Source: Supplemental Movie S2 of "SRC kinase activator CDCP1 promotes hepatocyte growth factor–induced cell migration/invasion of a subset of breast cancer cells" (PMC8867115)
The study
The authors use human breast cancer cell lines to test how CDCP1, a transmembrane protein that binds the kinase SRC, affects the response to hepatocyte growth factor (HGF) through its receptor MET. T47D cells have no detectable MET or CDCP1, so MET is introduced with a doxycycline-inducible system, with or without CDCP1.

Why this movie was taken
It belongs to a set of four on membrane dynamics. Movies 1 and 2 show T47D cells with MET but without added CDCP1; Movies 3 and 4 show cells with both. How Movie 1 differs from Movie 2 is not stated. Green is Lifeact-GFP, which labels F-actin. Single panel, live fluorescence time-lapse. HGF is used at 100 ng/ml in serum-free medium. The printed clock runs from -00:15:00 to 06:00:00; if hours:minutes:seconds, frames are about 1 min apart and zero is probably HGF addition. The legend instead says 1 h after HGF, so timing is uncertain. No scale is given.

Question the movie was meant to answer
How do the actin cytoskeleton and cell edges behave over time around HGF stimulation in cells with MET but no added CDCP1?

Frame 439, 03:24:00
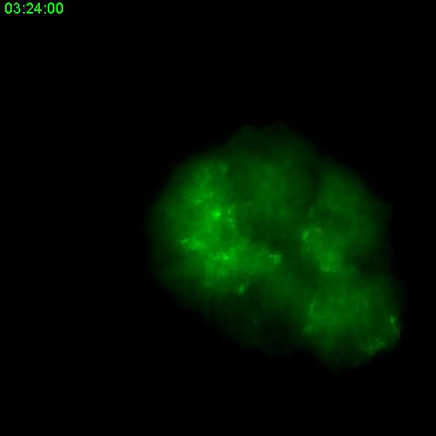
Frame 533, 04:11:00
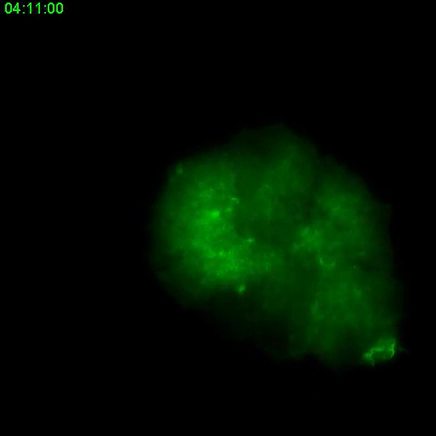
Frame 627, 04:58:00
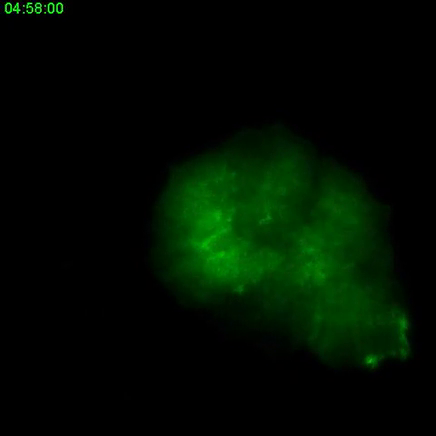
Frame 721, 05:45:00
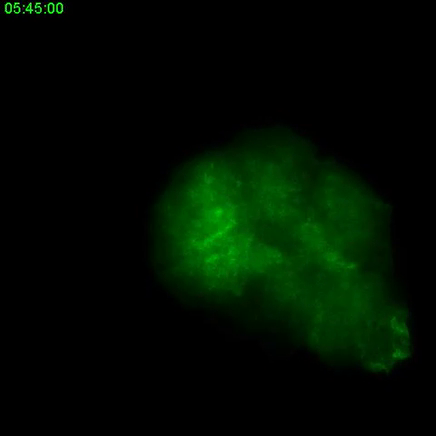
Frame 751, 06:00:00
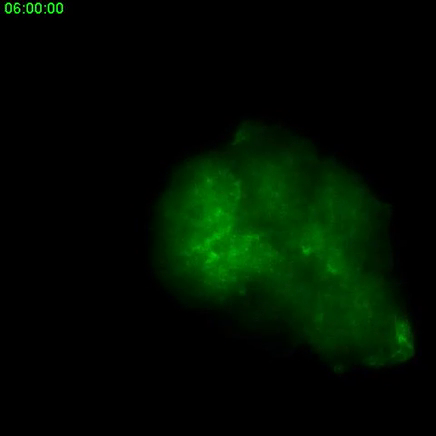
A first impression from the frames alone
One corner becomes a leader-like front and the rounded island ends as a teardrop, without scattering. Seen: after about 185 min one outer corner is active almost continuously and ratchets outward, recovering after losing about a third of its gain. The rest of the margin stays mostly smooth, and the island changes from a lobed disc to a teardrop pointing at that corner. Known: HGF can induce leader-like cells in epithelia. Inference: weak late signalling, or ligand-independent drive, is focused into one stable axis by local Rac memory or adhesion, giving collective polarity instead of dispersal. It begins hours after the main actin burst has fallen, so it may be a separate late programme.

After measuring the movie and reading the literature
One corner takes over late protrusion in one island
In one of two small islands of breast cancer cells without the protein CDCP1, edge actin activity settled on one corner about three hours after the clock's zero, and that corner stretched out in two steps and stalled while a nearby edge drew in, so the island changed shape without growing or travelling.

The controls that would link this event to HGF do not exist in the data: there is no HGF-free island, no late MET inhibitor, and no Rac or adhesion reporter. What follows describes one event in one island.

The first reader saw an island of T47D cells with MET, but no added CDCP1, end as a teardrop pointing at a busy corner. That is correct. With default settings the lower-right corner is active in every sampled frame from 185 min, and its 40-degree sector holds 83-94% of rim actin, against 26% for the best sector in the first hour. Across nine other settings the late sector still leads, at 48-97%, but weak corner activity before 185 min appears at low cut-offs, so the start is not from complete silence. The corner moves out about 10 px, loses 40% of that, recovers, reaches about 28 px by 270 min, and stalls. Aspect ratio rises from 1.31 to 1.46 while area and the rear edge barely change.

Two facts were missed. The lobe was pointed from the first frame and a spike marked the site. And after the corner has mostly advanced, the neighbouring bottom edge falls silent and draws in about 20 px, roughly balancing area gained. The order argues against that edge pushing the corner out. Competition between the two fronts is tempting, but their actin signals show no consistent opposition, and the bottom edge lay about as far in at the start, though drift is mixed into that value.

The interpretation is partly supported. 'Leader-like' describes the shape; the rear does not follow, so collective migration is not shown. Weak or ligand-independent late signalling is disfavoured by blots showing MET, AKT and ERK still phosphorylated at 4 h, but those are populations. In the only sibling island, Movie 1, edge actin also returns late, yet it wanders and the outline hardly moves. Thus late activity is 2 of 2, the stable corner 1 of 2. Both CDCP1 islands have persistent sites from early on, without a stable teardrop.

The paper does not report the event: its movie legend covers 1 h and Fig. 4 ends at 60 min. It states that HGF could not promote lamellipodia in T47D cells; this island is a late exception. Local leader fronts in epithelia are known, as are HGF-driven outward motion and scattering. I score it as a measured single case of a known kind. Many islands with and without HGF would settle it; equally persistent corners without HGF would refute the HGF reading.

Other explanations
1. Spontaneous corner activity, not HGF-driven. For: pre-existing corner; no HGF-free control; stable corner in 1 of 2. Against: signalling persists at 4 h, late edge actin in 2 of 2 MET-only islands. 0.4.
2. The bottom edge retracts and pushes or squeezes the corner out. For: gain and loss nearly balance; brief bottom dips near 197 and 210 min around the first step. Against: median bottom withdrawal in those intervals is only 4-6 px, and the corner stays above 20 px from 248 min while the bottom stays beyond -5 px only from 274 min. 0.07.
3. Competition between fronts: the winning corner silences the bottom. For: order of events, once in one island. Against: frame-to-frame correlation of corner and bottom actin at 185-267 min is -0.29 to +0.21 over nine settings, with no consistent opposition; both were active together. The bottom was also about 26 px further in at 1-10 min, before any corner event, though field drift is mixed into that value (corner -12, rear +13 px). So its withdrawal may be independent. 0.15.
4. Drift, focus, bleaching or threshold artefact. Against: four outline thresholds, nine activity settings, fixed rear, corner brightening while the image dims. 0.02.
5. True collective migration beginning. For: centroid moves about 6 px in x. Against: the rear is fixed, so outline change explains it. 0.1.

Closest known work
Nearest, opened: PMC6110746. Leader cells with large lamellipodia arise at a few sites on MDCK wound margins after a quiet 30-45 min, and more after about three hours. Same: a local front selected in a cohesive epithelium. Differs: wound sheet, traction measured, no HGF in the passages read.
PMC5379206 (opened): HGF makes islands of about 1,000 MDCK cells expand faster with straight outward paths and smoother margins; it cites wound studies in which HGF induced leader-like cells. Differs: area grows, no single corner.
PMC4422589 (opened): sparse MDCK islands scatter over hours of HGF, with RhoA activity in lamellipodia. Differs: they scatter.
PMC2949652 (opened): Boyden-chamber migration, including T47D; no island imaging.
PMC13279283 (abstract only): front-back coupling in single cells.
What is left as new: only the time course in one MET-expressing T47D island.

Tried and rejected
Front competition: frame-to-frame correlation of corner and bottom actin gives -0.29 to +0.21, so not claimed. Squeezing by the bottom edge: wrong order. Complete corner silence before 185 min: fails at low cut-offs. Optical flow: recovered an imposed shift, but tracks ran off by up to about 120 px on diffuse texture, not used. Corner periodicity: no repeat peak above about 0.2. Movies 3 and 4: last frames show another field and were excluded from the timed windows; their radii flip at separate protrusions and Movie 4 is brighter, so used only loosely. No physical scale, so no speeds in micrometres.

